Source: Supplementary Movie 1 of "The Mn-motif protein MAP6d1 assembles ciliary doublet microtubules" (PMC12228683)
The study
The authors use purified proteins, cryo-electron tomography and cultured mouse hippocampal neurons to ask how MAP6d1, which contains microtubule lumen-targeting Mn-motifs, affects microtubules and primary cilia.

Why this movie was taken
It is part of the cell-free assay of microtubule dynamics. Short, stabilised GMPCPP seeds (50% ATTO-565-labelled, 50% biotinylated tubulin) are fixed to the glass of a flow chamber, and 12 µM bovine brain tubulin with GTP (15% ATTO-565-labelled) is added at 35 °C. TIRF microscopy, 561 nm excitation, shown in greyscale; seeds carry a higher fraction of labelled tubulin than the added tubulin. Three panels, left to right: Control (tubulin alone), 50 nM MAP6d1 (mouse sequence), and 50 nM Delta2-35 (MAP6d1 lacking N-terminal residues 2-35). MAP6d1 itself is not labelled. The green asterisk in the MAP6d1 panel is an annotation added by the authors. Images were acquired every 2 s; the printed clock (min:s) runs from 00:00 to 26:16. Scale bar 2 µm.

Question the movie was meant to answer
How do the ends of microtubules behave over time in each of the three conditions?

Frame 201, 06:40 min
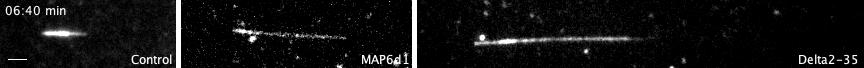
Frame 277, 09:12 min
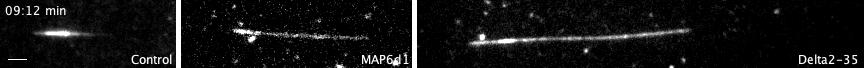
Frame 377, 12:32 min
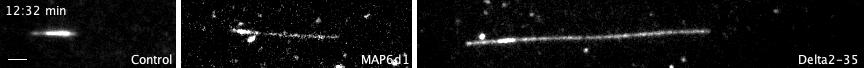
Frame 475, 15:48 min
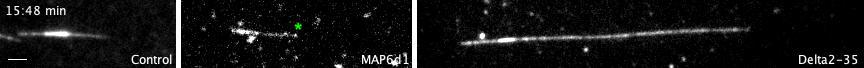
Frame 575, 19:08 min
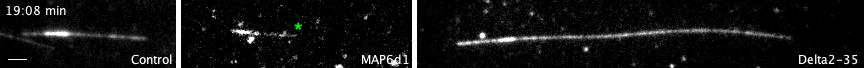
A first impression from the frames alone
The Delta2-35 slower end grows in steps, with stalls of one to more than two minutes, so pausing is not unique to full-length MAP6d1. Seen: in the close-ups this end sits at nearly the same place in every sampled frame from 17:12 to 19:28 (net change about 0.1 µm or less), then grows again by about 0.2 µm per 44 s. Earlier plateaus appear from about 06:00 to 07:28 (containing the brief 06:52 loss) and from about 09:00 to 11:12. My notes said Delta2-35 had no sustained pause; that holds only for the long end. Inference: the mutant, or tubulin alone at a probable minus end, can enter a stable, non-growing state and leave it again. The distinctive feature of full-length MAP6d1 would then be the length of the pause, or its occurrence after shrinkage, rather than pausing as such.

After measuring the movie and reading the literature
Slow microtubule end stalls, then grows again
In one filmed microtubule grown with a mutant protein said not to cause pausing, the slow-growing end stood still once for about two and a half minutes, but the one protein-free control microtubule in the same movie also slowed below the authors' pause limit, so the stall does not show that the mutant causes pauses.

The cause of this stall is untested, and a test added at the end went against my first explanation. What is seen is one stall, in one Delta2-35 microtubule.

Microtubules have a fast and a slow end. The paper says full-length MAP6d1 makes them pause, and that the Delta2-35 mutant 'did not induce microtubule pausing'. The first reader saw the mutant's slow end standing still.

For one episode that is right. With drift correction and sub-pixel tracking every 4 s, the slow end moves at 0.017 µm/min from 17:15 to 19:45, with 0.03 µm scatter. Five thresholds agree and the tip is sharp, so it has not floated out of view. Growth then resumes. Of the earlier 'plateaus', 06:00-07:28 is growth, loss and regrowth, and 09:00-10:40 is a shorter slow stretch. 'Grows in steps' is too strong.

By the authors' written rule (minus end below 0.12 µm/min) this would be a pause. Yet Supplementary Fig. 1 plots minus-end pauses only for full-length protein, and Supplementary Fig. 4 has no pause plot.

Does it show that the mutant can pause ends? No. The single tubulin-alone microtubule in the movie also slows at its slow end, well away from the seed, to 0.04-0.09 µm/min from 10:20 to 12:20, although the legend says such microtubules never paused. Slow-end growth simply runs near the cut-off. Ordinary variability is my leading reading (about 50%). Against it, the mutant's stall is longer and flatter than the control's, and simulated noisy growth gives such a run with probability 0.008-0.12.

A glass speck is the main rival (about 33%). The only prominent static speck on this path lies about 0.1-0.2 µm from the stalled tip, and jitter drops as the stall begins. But only 1 of 6 slow stretches lies within 2 px of it, the tip halts just past it, and the other end crossed a brighter speck without delay (0 of 1).

Pauses in purified tubulin are published for plus ends under tension, barrier stalls too, and minus-end pausing is noted as less obvious because dynamics are slow. What is left as new is a single slow-end stall in a condition reported as non-pausing. Residual mutant activity is possible but weakly supported (8-12%). The claim 'pausing is not unique to full-length MAP6d1' holds only as 'sub-threshold slow-end growth occurs in 1 of 1 mutant and 1 of 1 control microtubules shown'. The paper's contrast in long pauses is not challenged. The decisive check is minus-end pause scoring across the authors' control and mutant microtubules, with glass specks mapped.

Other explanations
R1, contact with a glass-bound speck (about 33%; lowered from about 60% after an added test). FOR: the only prominent static speck on this end's path is at x = 458 (9 grey levels, others 0.9 or less). The stalled tip is at 456.3-457.0. Lateral jitter falls from 0.47 to 0.10 px at stall onset. Subtracting the speck does not move the fit. AGAINST: only 1 of 6 slow stretches lies within 2 px of the speck, 2 of 6 within 3 px, 4 of 6 are 8-16 px away. The tip stops 1-1.7 px (0.1-0.2 µm) PAST the speck; dwell at 458 itself is ordinary (76 s, 48th percentile rank from top) and peaks at 455.5 (184 s), contrary to a simple end-on obstacle. The same microtubule's other end crossed a brighter speck (724.5) with no delay, 28 s against 29 s expected: 0 of 1 stalled. Jitter returns to 0.27 px while the stall continues. Attachment just behind the tip remains possible.
R2, residual reversible pausing by Delta2-35 (about 12%). FOR: flat stop and restart below the authors' limit; longest flat run is in the mutant. AGAINST: one event, one microtubule; control also passes below the limit; no minus-end pause data for the mutant.
R3, artefact (about 3%): drift, defocus, hidden cycles. AGAINST: checks.
Other/unknown: about 2%.

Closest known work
Nearest: PMC10752587 (opened at passages): purified-tubulin growth is interrupted by frequent stochastic pauses, often tens of seconds. Same: pause then resumed growth with no pausing factor. Differs: plus ends, under tension, shorter.
PMC6035287 (opened at passages): plus ends at fabricated barriers slide, stall or buckle; stalls last until catastrophe. Same: arrest at an object. Differs: tall wall, plus end; here growth resumes.
PMC12170345 (opened at passages): zero plus-end pauses scored with tubulin alone; CSPP1 pausing 'less obvious at the minus ends because of their overall slower dynamics'. Same: scoring difficulty. Differs: proteins.
Left as new: one roughly 2.5 min slow-end stall with Delta2-35, in a condition reported as non-pausing. Searches found no report of it, but cover open papers only.

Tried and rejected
My first leading explanation (glass speck) was demoted after a check: 1 of 6 stretches within 2 px, 0 of 1 comparison crossings stalled, tip stops past the speck. A check's plus-end trace is unreliable after about 18 min (it locks near 790 px), so specks at 811 and 815 are untested; the one at 655 was passed before the tested window. The full-length panel's pause also lies beside a static bright band (294.5 px; tip at 297), but the tip was already at 293 at time 0, so whether this is glass or lattice cannot be tested.
Drift rejected. First trace before 5 min locked to the bright bead, discarded. Control 'pauses' at 2:00-4:48, 20:00-23:40 and plus-end 9:32-11:36 rejected as seed-edge lag. Full-length slow end stays at its seed all movie (0.017 µm/min), uninformative. First null test with unbounded slope criterion replaced by a check. The Delta2-35 long end's dim stretch at 3-9 min looks like lift-off from the glass, not a pause.

